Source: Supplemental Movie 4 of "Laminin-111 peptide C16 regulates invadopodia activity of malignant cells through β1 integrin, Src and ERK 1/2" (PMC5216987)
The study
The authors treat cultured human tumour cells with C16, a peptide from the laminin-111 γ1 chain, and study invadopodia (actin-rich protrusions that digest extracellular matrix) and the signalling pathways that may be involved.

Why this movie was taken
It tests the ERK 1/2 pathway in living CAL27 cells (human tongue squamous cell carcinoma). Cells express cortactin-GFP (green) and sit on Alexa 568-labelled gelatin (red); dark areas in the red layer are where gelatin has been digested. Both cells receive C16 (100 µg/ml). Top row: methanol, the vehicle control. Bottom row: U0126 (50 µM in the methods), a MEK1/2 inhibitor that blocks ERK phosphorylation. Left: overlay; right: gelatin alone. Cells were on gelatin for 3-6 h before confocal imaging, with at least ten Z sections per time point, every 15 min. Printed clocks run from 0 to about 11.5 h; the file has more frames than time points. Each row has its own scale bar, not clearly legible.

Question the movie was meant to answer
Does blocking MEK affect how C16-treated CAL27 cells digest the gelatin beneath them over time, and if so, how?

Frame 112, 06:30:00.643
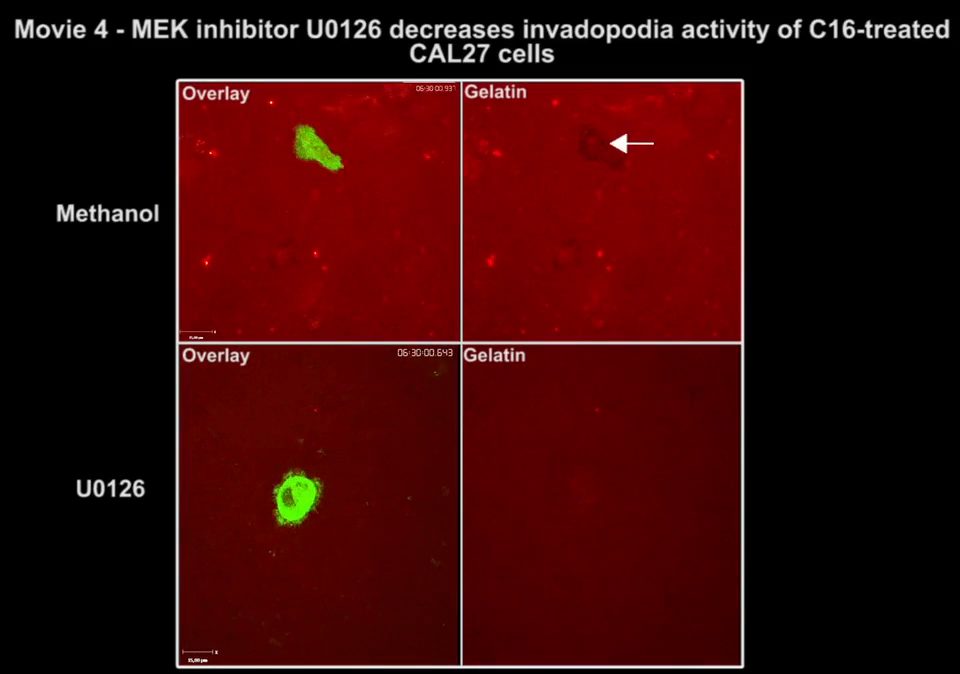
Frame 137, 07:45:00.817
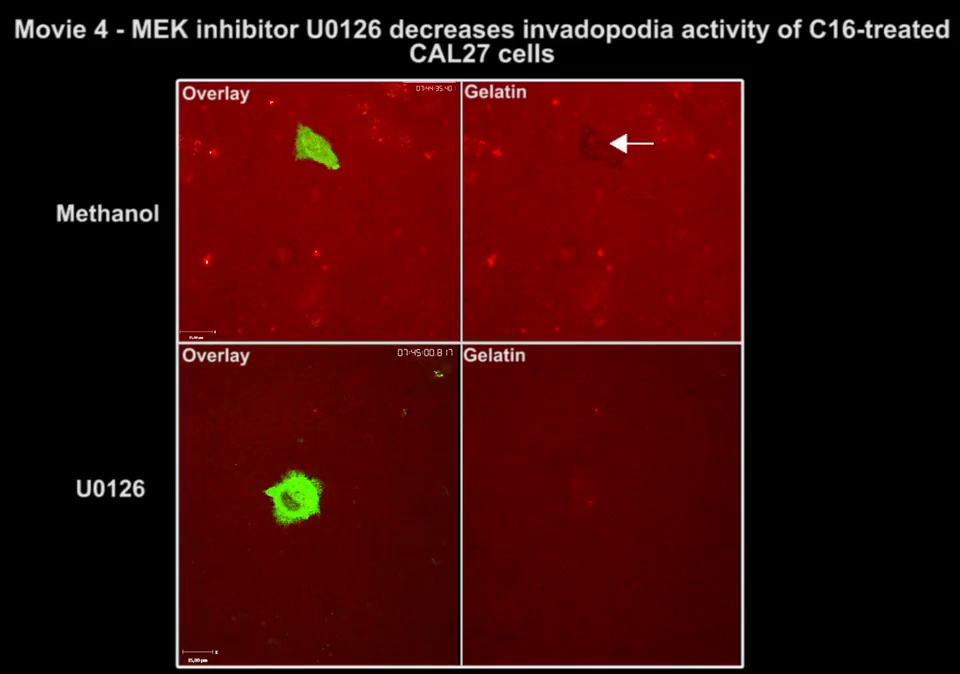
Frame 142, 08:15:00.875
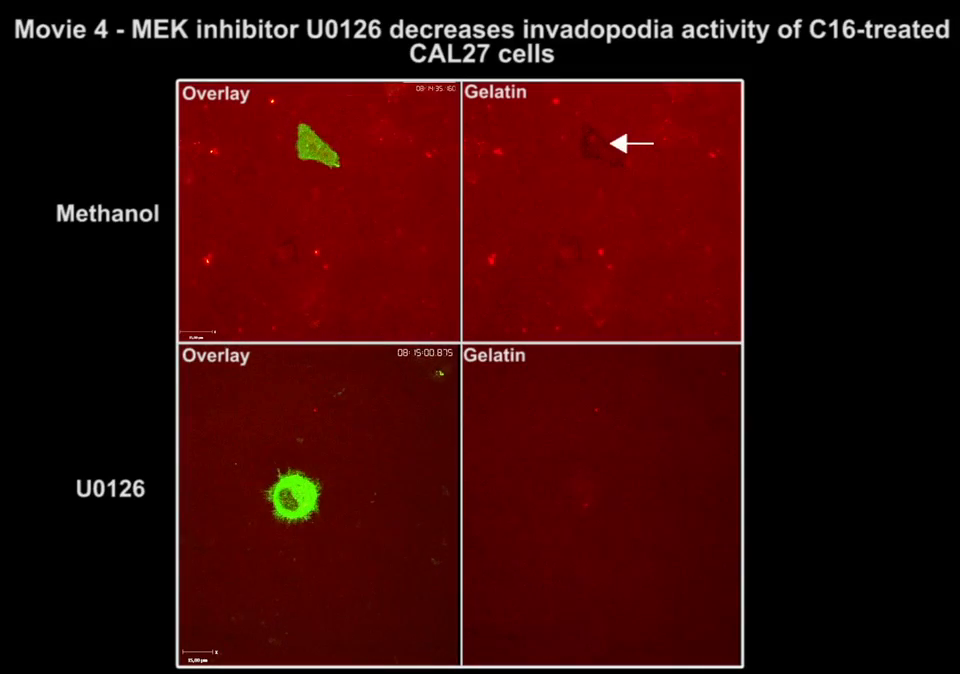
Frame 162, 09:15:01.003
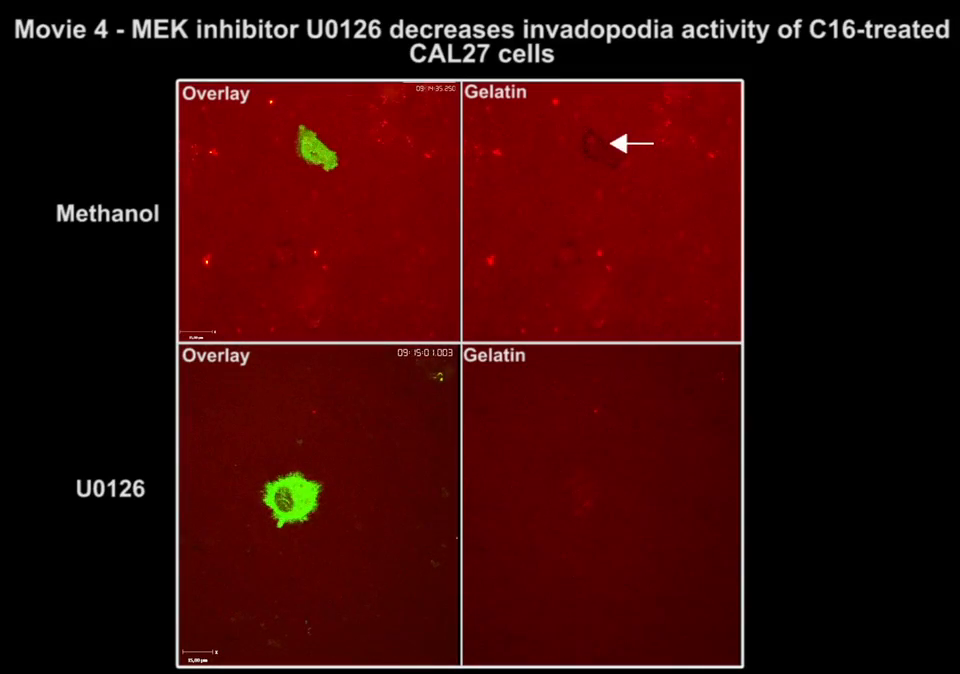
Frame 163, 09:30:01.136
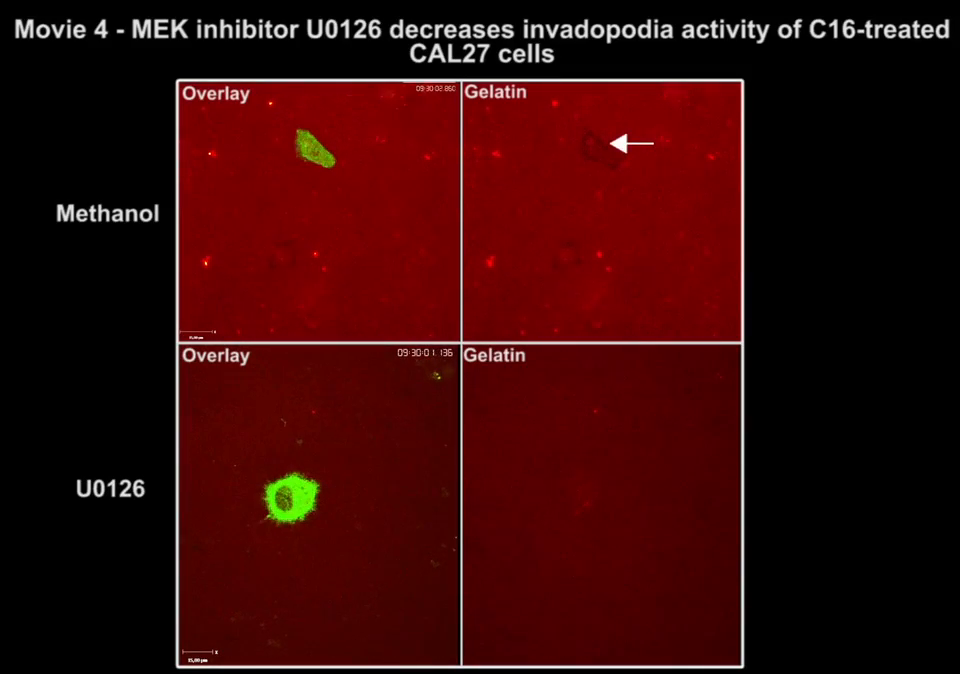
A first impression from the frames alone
The MEK-inhibited cell accumulates discrete gelatin-channel spots without leaving a visible hole. Frames and notes: small bright spots appear at about 06:00-06:15, are present at every time point from 07:00, become several, and form a row whose front reaches the root of the arm. They are more discrete than the broad cortactin-GFP signal, so simple bleed-through explains them poorly. Established: cells can take up gelatin fragments and carry them to lysosomes. Inference: uptake and trafficking may continue with MEK blocked while net surface clearing stays below detection, so a hole-only readout could miss part of matrix processing. Autofluorescent vesicles or traction-gathered gelatin remain possible.

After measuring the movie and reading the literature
Red-channel spots build up inside drug-treated tumour cells
In both of the two drug-treated tumour cells filmed, small moving bright spots appear in the gelatin colour channel after five to six hours; they are probably swallowed gelatin, but what they contain was not tested, and faint cells in one drug-free film seem to make similar spots.

What is missing comes first: no cell was filmed on unlabelled gelatin, no depth or lysosome marker is available, and no vehicle cell gives a matched uptake rate. That the spots are gelatin in vesicles is therefore inference.

The observation itself holds. In the U0126-treated CAL27 cell, bright spots appear in the gelatin channel about six hours into imaging, vanish for two time points, and are then present at 19 of 19 time points from 07:00 to 11:30. Contrast is 21-47 grey levels, against 6-15 before. At the eight spot-bearing points tested, the signal is 2.8-5.0 times the cell-free null; ordinary cell texture also passes that null slightly at several spot-free points. One spot becomes several, forming an arc to the root of the new arm. The brightest position travels about three times as far as the cell centre while a speck in the substrate stays put. The spots are thus not fixed in the gelatin and differ from the broad red glow seen from the start.

The U0126-treated HT1080 cell of Movie 5 does the same from about 5-5.5 h, making 2 of 2 U0126 focal cells. None of three scoreable focal cells without U0126 shows a build-up, but only one of them had C16. Against drug dependence, faint bodies in the vehicle row of Movie 4, probably bystander cells, also gain moving spots. Whether the drug matters is therefore open.

The best explanation is ordinary: cells take in labelled gelatin and collect it in lysosomes. The missing hole is no objection, since spreading the spot signal over the footprint would dim the gelatin by under one grey level, while the hole test resolves two to three. Equally, the cell's glow hides the ground beneath it, and the Movie 5 U0126 cell lies by a dark patch already faintly present at the start. Autofluorescent lysosomes are the main rival: the vehicle-row spots are greener than the static gelatin clump.

The first reader's interpretation is partly supported. Uptake under MEK block is plausible; a separation of uptake from clearing caused by that block is not shown.

The source paper's U0126 figures plot only digested area, and I found no passage on gelatin uptake, though not every section was read. The nearest paper opened shows labelled matrix reaching lysosomes within 12 h and no loss of uptake with a MEK inhibitor, although an ERK inhibitor at 50 uM reduced it (PMC11637276). What is left as new is the setting, and a caution about hole-only readouts.

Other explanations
(1) Autofluorescent lysosomes/lipofuscin, including light damage from 12 h of imaging: 22%. For: greener vehicle-row spots, late onset. Against: red spots poorly matched in green in the Movie 5 U0126 cell (r 0.02-0.26, a check, though GFP may mask a match); Movie 5 vehicle cell, filmed as long, lacks them. (2) Drug fluorescence or precipitate, or drug-caused vesicles: 9%. For: 2 of 2 U0126 focal cells against 0 of 3 scoreable others; new red debris in the Movie 5 U0126 field after about 6 h. Against: spot clusters in the Movie 4 vehicle row, if these are the same thing, which is not proven. Two searches found no usable paper on U0126 fluorescence. (3) Traction-gathered gelatin or uptake of debris rather than substrate gelatin: 9%. For: spots near the arm root; debris is present. Against traction: spot path about three times the cell displacement, perinuclear start. Debris uptake is not excluded. (4) Focus or cell-shape change, bleed-through, compression: 3%. For: the nucleus becomes visible in Movie 4 at about 05:30, just before the spots; gap at 06:30-06:45. Against: in Movie 5 the nucleus is visible from the start and spots are still late; 19 of 19 later time points.

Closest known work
Nearest, opened: PMC11637276. Breast cancer cells take labelled Matrigel, collagen I and cell-derived matrix into EEA1 then LAMP2 compartments over 3-12 h; p38 inhibition impairs uptake, MEK1/2 inhibition (PD98059) did not reduce it, ERK1/2 inhibition at 50 uM did. Same: labelled matrix, hours-long build-up, persistence under MEK block. Left as new: only the setting (U0126, C16, gelatin, one CAL27 and one HT1080 cell), without markers. PMC11112124, opened for keywords only: late endosome/lysosome-derived vesicles at invadopodia; nothing found on gelatin uptake. Seen as search abstracts only: PMC10791009, macropinocytosis-dependent matrix uptake; PMC9033714, uPARAP/Endo180 collagen endocytosis.

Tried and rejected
First shifted-mask null was contaminated by label and speck; redone in a check. Per-row peak counts in Movie 4 vehicle, Movie 1 C16 and late Movie 2 C16 were contaminated by arrows, hole rims, labels or speckled gelatin and are not used. Colour ratios inside GFP-positive cells reflect GFP and cannot separate gelatin from autofluorescence. Drug-only origin was tested with the vehicle-row spots: weakened, not excluded. One plotting run failed on memory and was repeated.

